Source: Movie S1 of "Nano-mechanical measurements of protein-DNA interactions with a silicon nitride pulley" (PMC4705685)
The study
The authors build a single-molecule device in vitro, with no cells. Molecules of lambda phage DNA (48.5 kb, contour length 16.2 µm) are attached by one end to the outside of a square glass capillary and by the other end to a superparamagnetic bead 1 µm in diameter. A permanent magnet pulls on the beads, and in other experiments a thin silicon nitride blade is brought against the DNA.

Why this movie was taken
It is a test of the tethered beads in the field gradient of a permanent magnet, before any scanning with the blade. The image is grey-scale transmitted light from an inverted microscope, in a single panel, with no fluorescence. The DNA itself is not visible; only bead positions report on it. The capillary lies in the focal plane. A bead may be held by one DNA molecule or by more than one. Scale bar 20 µm; the printed clock runs from 0.0 to 50.0 s.

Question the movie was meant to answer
How do the positions of the beads relate to the magnetic field gradient, and do all beads behave alike?

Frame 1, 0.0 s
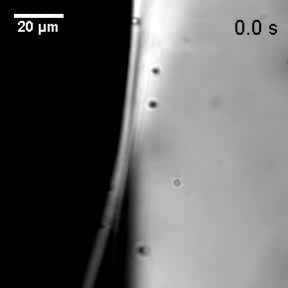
The system is a set of DNA springs without cells. Each lambda DNA molecule is anchored at one end to the glass capillary and at the other to a 1 µm superparamagnetic bead. The field gradient magnetises and pulls the bead, while the DNA resists, mainly because straightening a randomly coiled polymer costs entropy. In other stretching work, this resistance is soft at first and rises steeply as extension nears the contour length, here 16.2 µm. The DNA is unseen, so each bead's distance from its anchor reports extension. The test is whether beads follow the gradient, and whether they all do so alike.

At 0.0 s, two neighbouring beads stand roughly 10–11 µm off the edge of the dark glass, about two-thirds of the contour length. If each hangs on one DNA anchored in this plane, its tether is still far from taut and probably carries about 0.2 pN; extra tethers or an anchor out of plane could also keep a bead close. Another bead sits against the glass, perhaps stuck or very tightly held. Two lower beads lie farther out, one near or beyond a single DNA's reach, so they may be free or anchored elsewhere. One frame cannot reveal the magnet's position or prove tethering; linked motion will be the evidence.

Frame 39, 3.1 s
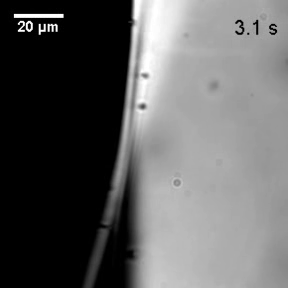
The DNA tethers shorten abruptly, probably because the magnetic pull drops and lets the stretched polymers recoil. The two neighbouring beads hold nearly steady for about 2 s, begin to shift by 2.6 s, then move most of the way in the next half second. Each travels about 4 µm toward the glass, ending roughly 6 µm from its edge. Drag on a 1 µm bead at that speed is near 0.1 pN, which DNA's entropic tension could supply; a reversed gradient pushing beads inward would look similar.

The lowest bead moves inward by a similar distance at the same time, so it now looks tethered or magnetically driven rather than simply free. The bead on the glass shifts only about 1.7 µm, so it is tightly held rather than wholly stuck. The ringed bead stays still and is probably fixed to a surface. A defocused particle drifts steadily along the capillary with little inward motion, which argues against bulk flow as the cause.

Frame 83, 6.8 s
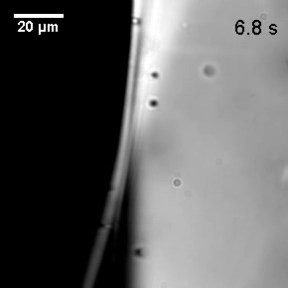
The magnet's pull probably fades further and then returns, so the DNA tethers relax almost completely and are drawn out again. The two neighbouring beads slow as they near the glass, covering the last 6 µm or so in about 2 s, which fits a polymer whose tension falls as it coils. They reach the rim near 5.0 s, begin to leave by 5.6 s, then move out at roughly 6–7 µm/s. A slack DNA can pull a bead in but cannot push it this far out, so the outward stroke needs an external force.

The lowest bead disappears into the dark zone beside the glass and re-emerges as the others return, so it follows the same cycle. The uppermost bead shifts only about 2 µm, consistent with shorter or multiple attachments. The defocused particle keeps drifting along the capillary without reversing, which further weakens bulk flow as the cause.

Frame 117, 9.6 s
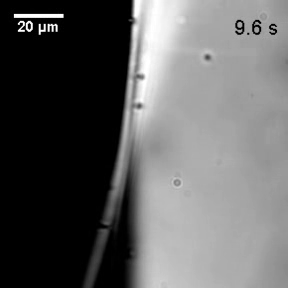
The DNA tethers complete a second stretch and recoil, so the cycle is reversible. After 6.8 s the paired beads advance only another 1–1.5 µm and then hold from about 7.3 to 8.3 s. That pause probably marks a force balance: for a single DNA extended 11–12 µm, tension would be roughly 0.2–0.3 pN. The pull then probably drops, and both beads run back at 6–7 µm/s or faster, slowing to about 3 µm/s near the rim, about 7 µm in all. This slowing fits a spring that weakens as it coils, with extra drag near the glass.

The lowest bead makes the same journey in step, about 6–7 µm inward. The uppermost bead and another on the lower rim shift only 1–2 µm but at the same time, so all feel one drive through different tethers. The drifting particle, now sharper and bead-like, scarcely responds sideways, so it is probably non-magnetic or barely pulled.

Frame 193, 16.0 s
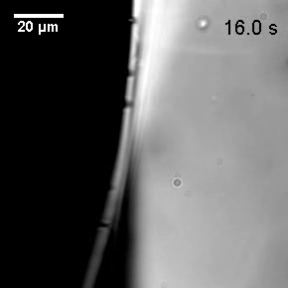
The paired DNA tethers finish recoiling and then stay slack, so the magnet's pull probably remains low for the rest of this interval. Both beads were still short of the glass at 9.6 s. They travel another 4.5–5.5 µm inward, most of it by 11.6 s at about 1.5–2.5 µm/s, then settle at the bright rim. The upper bead then slides about 1.5 µm along the rim, while a fixed feature of the glass stays put and the lower bead moves less. A slack tether allows thermal wandering on that scale, although slow fluid drift along the capillary could also push it.

This slow tail fits entropic recoil. A single lambda DNA near its coiled state should pull with only about 0.01 pN per µm of extension, which against bead drag gives a relaxation time near 1 s, longer beside a wall. A weak inward magnetic force could also hold them there.

The lowest bead slips back into the dark zone beside the glass in step, while the two tightly held beads barely move. The drifting particle passes through focus and continues along the capillary at about 2 µm/s, so it is not following the tethers' cycle.

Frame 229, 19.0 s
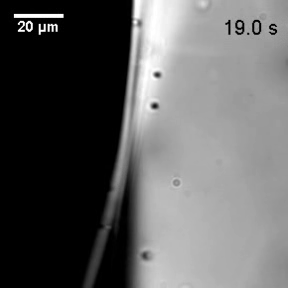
The DNA tethers are pulled out a third time, probably because the magnet's gradient returns. The paired beads stay at the rim until about 16.5 s, leave by 17.0 s, reach about 8 µm/s, then slow to roughly 2 µm/s, ending about 11 µm out. At that extension a single lambda DNA should pull back with about 0.2 pN, so rising tension probably brakes them. They are still creeping outward, but drag at this final speed is only about 0.02 pN, so they are probably close to balance with a pull that is still rising. A suddenly applied 0.2 pN could drive a free bead at about 20 µm/s, so the force probably builds gradually, with wall drag slowing the start.

The lowest bead re-emerges from the dark zone by 17.5 s and still moves outward at about 4 µm/s. It now lies near 19 µm from the visible rim, beyond one DNA's contour length, so its anchor is probably elsewhere on the glass. The two tightly held beads shift only 1–2 µm, consistent with shorter or multiple tethers. The drifting particle again shows no outward stroke, unlike beads feeling the pull.

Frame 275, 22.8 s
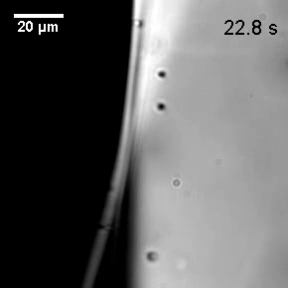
The DNA tethers keep lengthening, but slowly, so the magnet's pull is probably still growing gradually. The upper of the paired beads gains about 2 µm and the lower nearly 3 µm, at roughly 0.5–0.7 µm/s, reaching about 13–14 µm from the rim, farther than in the second stretch. A single lambda DNA extended about 13 µm should resist with about 0.6 pN, stiff enough to settle a bead in well under 0.1 s. Drag at this speed is below 0.01 pN, so the beads are probably near force balance throughout, following a changing force rather than lagging behind it.

The lowest bead creeps out about 2 µm in step, while the uppermost, tightly held bead gains only about 1 µm. All feel the same rising drive but respond by different amounts, probably through different tether number or anchoring. A new defocused particle drifts along the capillary without an outward stroke, which again argues against flow.

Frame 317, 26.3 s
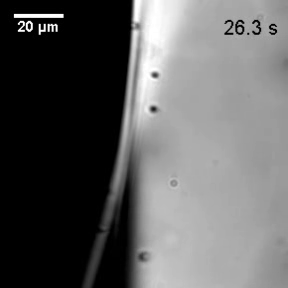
The DNA tethers hold a force balance for about 3 s, then begin a third recoil, probably because the magnet's pull has passed its peak. The paired beads stay within about 0.5 µm of their outward positions until at least 25.6 s, then run roughly 3 µm inward by 26.3 s, at about 6 µm/s. Since this is far from slack, they are probably tracking a falling force rather than recoiling freely. At the remaining 10–11 µm, a single lambda DNA would carry about 0.2 pN.

During the hold, the pair's spacing along the glass wanders, by roughly 0.2–0.3 µm per bead. That is the thermal jitter expected for a 13 µm tether under about 0.6–0.7 pN, although this short hold gives only a rough check.

The lowest bead recoils about 3 µm in step, while the uppermost moves only about 1.5 µm. The capillary itself slides about 1.5 µm along its axis, slowly during the hold and faster as recoil starts, since a fixed feature of the rim moves too. The ringed bead creeps about 1 µm toward the glass over the same seconds with faint specks, so it probably sits on another surface disturbed at the same time.

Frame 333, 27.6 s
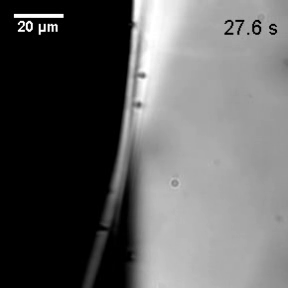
The DNA tethers carry the third recoil most of the way toward slack, again probably because the magnet's pull is fading. The paired beads travel another 5–6 µm toward the glass, starting at about 6 µm/s. A single lambda DNA at its starting extension could drive a free bead at roughly 20 µm/s, so residual magnetic force was probably still holding them back early on. By the end, 4–5 µm from the rim, DNA tension should be only about 0.04 pN, and bead drag takes a much larger share of it.

The pair does not slow in step: the upper bead slows progressively, while the lower runs on until 27.3 s and then nearly stops. Slackening tethers should allow thermal wandering of about half a micrometre, enough to explain much of this. The lower bead also slides about 2 µm along the glass. The capillary slides back about 0.6 µm the same way, so most of this belongs to the bead, perhaps reflecting its anchor's position.

The lowest bead recoils about 5 µm in step to the dark zone's edge, whereas the uppermost moves only 1–1.5 µm, again as expected for a shorter or multiple attachment.

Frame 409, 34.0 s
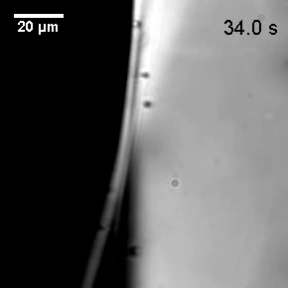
The DNA tethers finish their third recoil, stay slack for more than 3 s, then are stretched a fourth time, probably because the magnet's pull fades fully and returns. The paired beads settle at the rim by 29.6 s, but the upper one covers about 1 µm in the first second and about 3 µm in the next. Passive entropic recoil should slow instead, so a residual pull was probably still dying away, or a weak inward force acted.

While slack, both beads stay within about half a micrometre of the rim but shift along it by 1 µm or more, and their spacing changes by up to about 1.7 µm. The capillary slides back by nearly 1 µm meanwhile, which moves both beads, but a changing spacing suggests partly independent thermal wandering on soft tethers.

From about 33.3 s they move out about 6.5 and 8 µm, mostly within half a second, the lower again farther. The lowest bead, hidden during slack, reappears at the dark zone's edge, while the tightly held uppermost bead gains only about 2 µm. A loose particle keeps drifting along the capillary at about 6–7 µm/s without an outward stroke, again arguing against flow as the drive.

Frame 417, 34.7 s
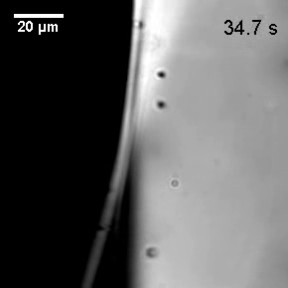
The magnet's pull probably rises faster than in earlier cycles, so the DNA tethers complete most of their fourth stretch quickly. The upper of the paired beads moves about 5 µm in the first third of a second, near 15 µm/s, then only about 2 µm in the next. The lower gains about 4 µm, then 1.5 µm. This is nearly twice the third stretch's peak speed.

Early on, bead drag alone would take about 0.15 pN, comparable to DNA tension, so the beads then lagged behind force balance. Both now stand roughly 13–14 µm out, where a single lambda DNA should resist with about 0.6–0.9 pN. That steep stiffening probably explains much of the braking, though the magnetic force may also be levelling off.

The lowest bead emerges fully from the dark zone, moving about 7 µm and slowing less. The uppermost bead shifts only about 1 µm, as expected for shorter or multiple tethers. The ringed bead stays put, so it still looks fixed rather than tethered.

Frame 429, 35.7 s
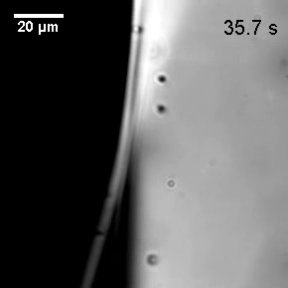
The DNA tethers of the paired beads hold their length, so the fast fourth stretch has ended in a force balance. Both beads remain about 13–14 µm from the rim, within about half a micrometre, where a single lambda DNA should carry roughly 0.6–0.9 pN against a similar magnetic pull.

The capillary, with all its anchors, slides about 2 µm along its axis. The pair and the tightly held uppermost bead shift 1.7–2 µm the same way, and so does a small fixed feature of the rim that never responds to the pull; most of the motion falls between about 35.2 and 35.7 s. A pull that merely changed direction would swing long tethers more than short ones and would not move the glass. The lowest bead moves nearly 3 µm and may also feel a slightly turned force.

The ringed bead and nearby specks shift together about 1.5 µm toward the glass at the same moment. Their different direction supports their sitting on another surface, while the shared timing suggests one mechanical disturbance of the chamber, perhaps from handling the magnet.

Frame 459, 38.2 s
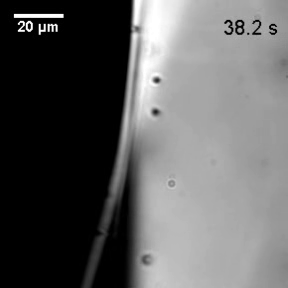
The DNA tethers hold their force balance for about another 2 s, then begin a fourth recoil, probably because the magnet's pull starts to fall. The paired beads keep within about half a micrometre of their outward distance until 37.7 s. Within the next half second both retreat about 2.4 µm toward the glass, at roughly 5 µm/s or more. About 11 µm of extension remains, where a single lambda DNA should still pull with 0.2–0.3 pN, strong enough to move a free bead far faster. The beads are therefore probably following a falling magnetic force, as in the third recoil.

The lowest bead moves inward about 2.5 µm at the same moment, and the tightly held uppermost bead about 1.5 µm, so one drive still reaches unlike tethers. The pair's spacing grows by nearly 1 µm, perhaps from thermal wandering or slightly different pull directions. The uppermost bead and the rim show little further axial shift, so the capillary's slide has probably stopped. The ringed bead stays put, as expected for a fixed one.

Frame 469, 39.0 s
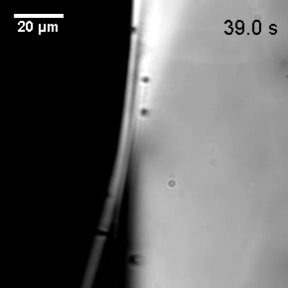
The DNA tethers continue their fourth recoil at an almost constant speed, so the magnet's pull is probably fading along with the DNA tension. Both paired beads move about 4.5 µm toward the glass at 5–6 µm/s, with no clear slowing, leaving roughly 6 µm of extension. If each hangs on a single lambda DNA, tension should have dropped from about 0.2 to 0.06 pN. Drag at this speed also takes about 0.06 pN, so residual magnetic force probably held much of the tension at the start but is nearly gone by the end. From here, the DNA's own slow relaxation should set the pace, although uncertain anchor positions make this balance approximate.

The pair's spacing widens by about half a micrometre and then narrows again, which fits thermal wandering on softening tethers. The lowest bead recoils nearly 5 µm into the edge of the dark zone, while the tightly held uppermost bead moves only about 1.4 µm, repeating the earlier contrast between tethers.

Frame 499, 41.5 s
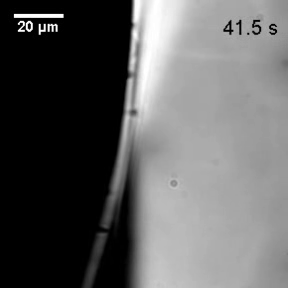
The DNA tethers finish their fourth recoil and go slack, now at a pace that coiling DNA can probably set by itself. The lower of the paired beads slows from about 4 µm/s to 1 µm/s and covers some 5 µm by 41.0 s. That roughly fits the 1 s relaxation expected of a single lambda DNA working against bead drag, with the magnet's pull nearly gone.

The upper bead, by contrast, keeps about 3 µm/s until 40.3 s, pauses, then steps inward again, about 6–7 µm in all. It ends at the inner edge of the bright rim, so the visible rim only approximates its anchor. Slack tethers should let beads wander by about 0.6 µm, which could explain the pause and the lower bead's small final outward move. The pair's spacing along the glass also widens by about 2 µm, which needs independent bead motion.

The lowest bead vanishes into the dark zone by 40.3 s. The capillary slides back more than 1 µm along its axis, carrying the uppermost bead and the fixed rim feature with it. The ringed bead and specks move back by under 1 µm over the same seconds, so the earlier disturbance is being undone on both surfaces.

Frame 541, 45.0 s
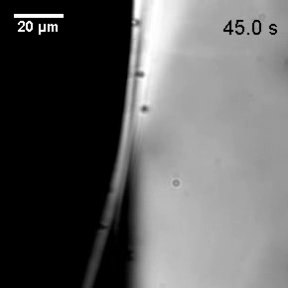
The DNA tethers stay slack for about 3 s and then begin a fifth stretch, probably because the magnet's pull returns. Until at least 44.3 s both paired beads remain within about 1 µm of the rim, yet their spacing first widens and then narrows by roughly 2 µm. Shared capillary motion or a uniform pull cannot easily do that, so the beads are probably wandering thermally and independently; a slack lambda DNA should allow about 0.6 µm of jitter per bead, slowly enough to follow here.

By 45.0 s the upper bead has moved out 3–4 µm and the lower about 5 µm, the lower farther as in several earlier stretches. At this extension a single DNA resists with only about 0.05 pN, so bead drag takes a comparable share of the magnetic force.

The lowest bead reappears at the dark zone's edge, while the tightly held uppermost bead gains only 1–2 µm. The lower-rim mark shifts about 1 µm along the glass, so a little bead motion may still be capillary movement.

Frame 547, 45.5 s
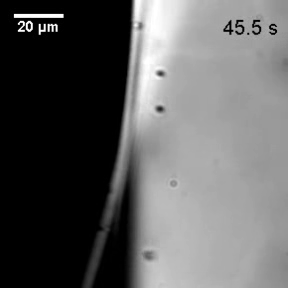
The magnet's pull probably rises steeply here, driving the fifth stretch of the DNA tethers at least as fast as the fourth. The upper of the paired beads travels about 8 µm in half a second, the first 4 µm at around 20 µm/s or more and the rest more slowly. At the faster speed, drag alone takes about 0.2 pN, more than a half-extended single DNA's tension, so the bead lags behind force balance.

The lower bead starts farther out and gains only about 6 µm, so the pair nearly draws level, about 13 µm from the rim. That fits steepening DNA resistance: a single molecule this extended should pull back with roughly 0.5–0.6 pN. Neither bead has clearly stopped.

The lowest bead emerges from the dark zone and moves about 7 µm without clear slowing, perhaps because its tether is less taut. The uppermost gains barely 1 µm, still tightly held. The ringed bead and specks shift together about 1 µm toward the glass, opposite to the pulled beads.

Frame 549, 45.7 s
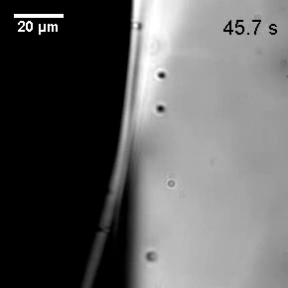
The DNA tethers of the paired beads near the end of their fifth stretch, as the molecules' steep stiffening probably catches up with the magnet's pull. Each bead gains only about 0.5 µm or less in 0.2 s, roughly 2–3 µm/s against 8–20 µm/s before, and their images, smeared along the pull at 45.5 s, become rounder. Drag at this speed is only about 0.02 pN, whereas a single lambda DNA extended about 13 µm should carry 0.6–0.7 pN. The beads are therefore probably back near force balance, and the remaining creep would reflect a pull that is still rising slightly.

The upper bead also slips about 0.7 µm along the glass, narrowing the pair's spacing. The glass shifts 0.1–0.4 µm the same way, so capillary motion explains part of this and thermal wandering probably the rest, since the lower bead does not follow. The lowest bead still advances about 0.5 µm, now slowing too. The ringed bead and specks again move about 1 µm toward the glass, opposite to the pull. The capillary's own slide begins within the same fraction of a second, so both surfaces are probably disturbed together, and the ringed bead is not responding to the magnet.

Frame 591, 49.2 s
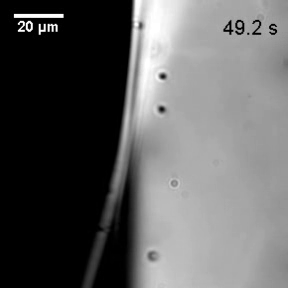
The DNA tethers hold their fifth stretch, so the magnet's pull and the molecules' tension probably stay balanced for the whole 3.5 s. The paired beads keep their outward distance within about 0.5 µm, and the lowest bead creeps out only about 0.6 µm before it too settles. The slow outward creep at 45.7 s has therefore essentially ended, with no recoil yet.

The pair still jitters: its spacing along the glass varies over about 1.5 µm, a spread of roughly 0.25 µm per bead if they move independently. In lateral magnetic tweezers, tension is read from extension and such sideways variance (PMC5831119). For tethers about 13.5 µm long this gives about 0.8–0.9 pN, close to the 0.7–0.8 pN expected of a single lambda DNA, though so short a record gives only a rough check. The tightly held uppermost bead barely moves.

The ringed bead and nearby specks move back together about 1.2 µm away from the glass, mostly within the first second, while the capillary wavers by several tenths of a micrometre along its axis. Both were probably displaced by one brief disturbance and are settling.

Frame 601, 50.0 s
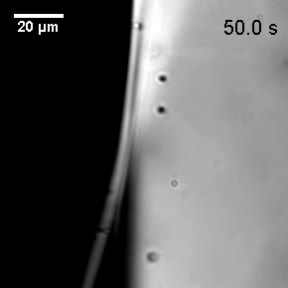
The DNA tethers stay stretched to the end of the movie, so the magnet's pull probably still balances their tension about 4 s after the fifth stretch, and no recoil has begun. All tethered beads keep their distance from the glass within about 0.3 µm. The paired beads' spacing narrows by about 0.7 µm, mostly because the upper one slides along the glass. The uppermost bead and the rim shift about 0.3–0.4 µm the same way, so slight capillary motion explains part of this and thermal wandering probably the rest.

Across the movie, the beads went out and back together repeatedly, which fits reversible DNA springs following a changing gradient, though the magnet itself was never seen. They did not respond alike: the paired beads travelled about 13–14 µm, as a single lambda DNA allows, while the uppermost moved at most about 3 µm, probably through a short or multiple attachment. The ringed bead, still again, never joined the cycle; its slow shifts followed the capillary's own displacement instead. Bead positions alone cannot count the molecules holding each one.

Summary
The system is a set of DNA springs in vitro. Each tethered bead is pulled outward, probably by the magnet's gradient, while unseen lambda DNA pulls it back toward the glass by entropic elasticity. The movie opens with the paired beads about 10 µm out. Their DNA recoils from about 2.6 to 5.0 s, stretches again by 7.3 s, recoils from 8.3 s and stays slack until about 16.5 s. A slower third stretch peaks near 22.8–25.6 s and recoils by 29.6 s. A fast fourth stretch (about 33.3–34.7 s) holds until 37.7 s and is slack by about 41 s. The fifth begins after 44.3 s and holds from about 46 to 50.0 s. The paired beads travel about 13–14 µm between slack and full stretch, within lambda's 16.2 µm. Their outward motion brakes near full extension, as expected when DNA stiffens, and their recoil often slows near the rim. Throughout, loose particles drift along the capillary without joining the cycle, arguing against bulk flow. The capillary itself slides by up to 3 µm along its axis after about 21 s, which adds to sideways bead motion but not to the strokes.

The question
The movie answers partly. Tethered beads move outward and return together, repeatedly, which fits positions set by balance between gradient and DNA tension. However, neither magnet nor field strength is visible, so the drive and a force–extension relation remain inferred. The beads clearly do not behave alike. At 19.0, 34.7 and 50.0 s the pair stands far out; at 41.5 s both lie on the rim. The uppermost bead moves only 1–3 µm, probably through a short or multiple attachment. The lowest follows the cycle, vanishing at 41.5 s, while the ringed bead never joins; it shifts only with the capillary's displacement. Positions alone cannot count tethers.

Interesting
The lowest bead reaches roughly 21 µm from the visible rim, beyond one lambda contour length. Its anchor is probably on hidden glass in the dark zone into which it retreats; less likely, two lambda molecules joined through their cohesive ends. Confidence is low. Fluorescent DNA staining and focusing through the capillary would locate the anchor; a sizing gel would detect dimers.

The paired beads' sideways jitter in the last hold (about 0.25 µm each) roughly matches a single tether near 0.8 pN, the quantity used to calibrate lateral tweezers (PMC5831119). Yet the opening hold, less stretched, jitters by only about 0.25–0.3 µm where one lambda at 0.2 pN should give nearly 0.5 µm. The agreement may therefore be chance, from short records, or the beads may carry more than one tether. Confidence is low. High-speed tracking at fixed magnet distances would test it.

Neighbouring DNA tethers finish recoiling differently: at 39.0–41.5 s the lower bead slows smoothly, while the upper pauses and steps. Thermal wandering is likeliest; transient DNA–glass sticking is possible. Confidence is low. Repeated releases with changed salt or surface blocking would separate them.

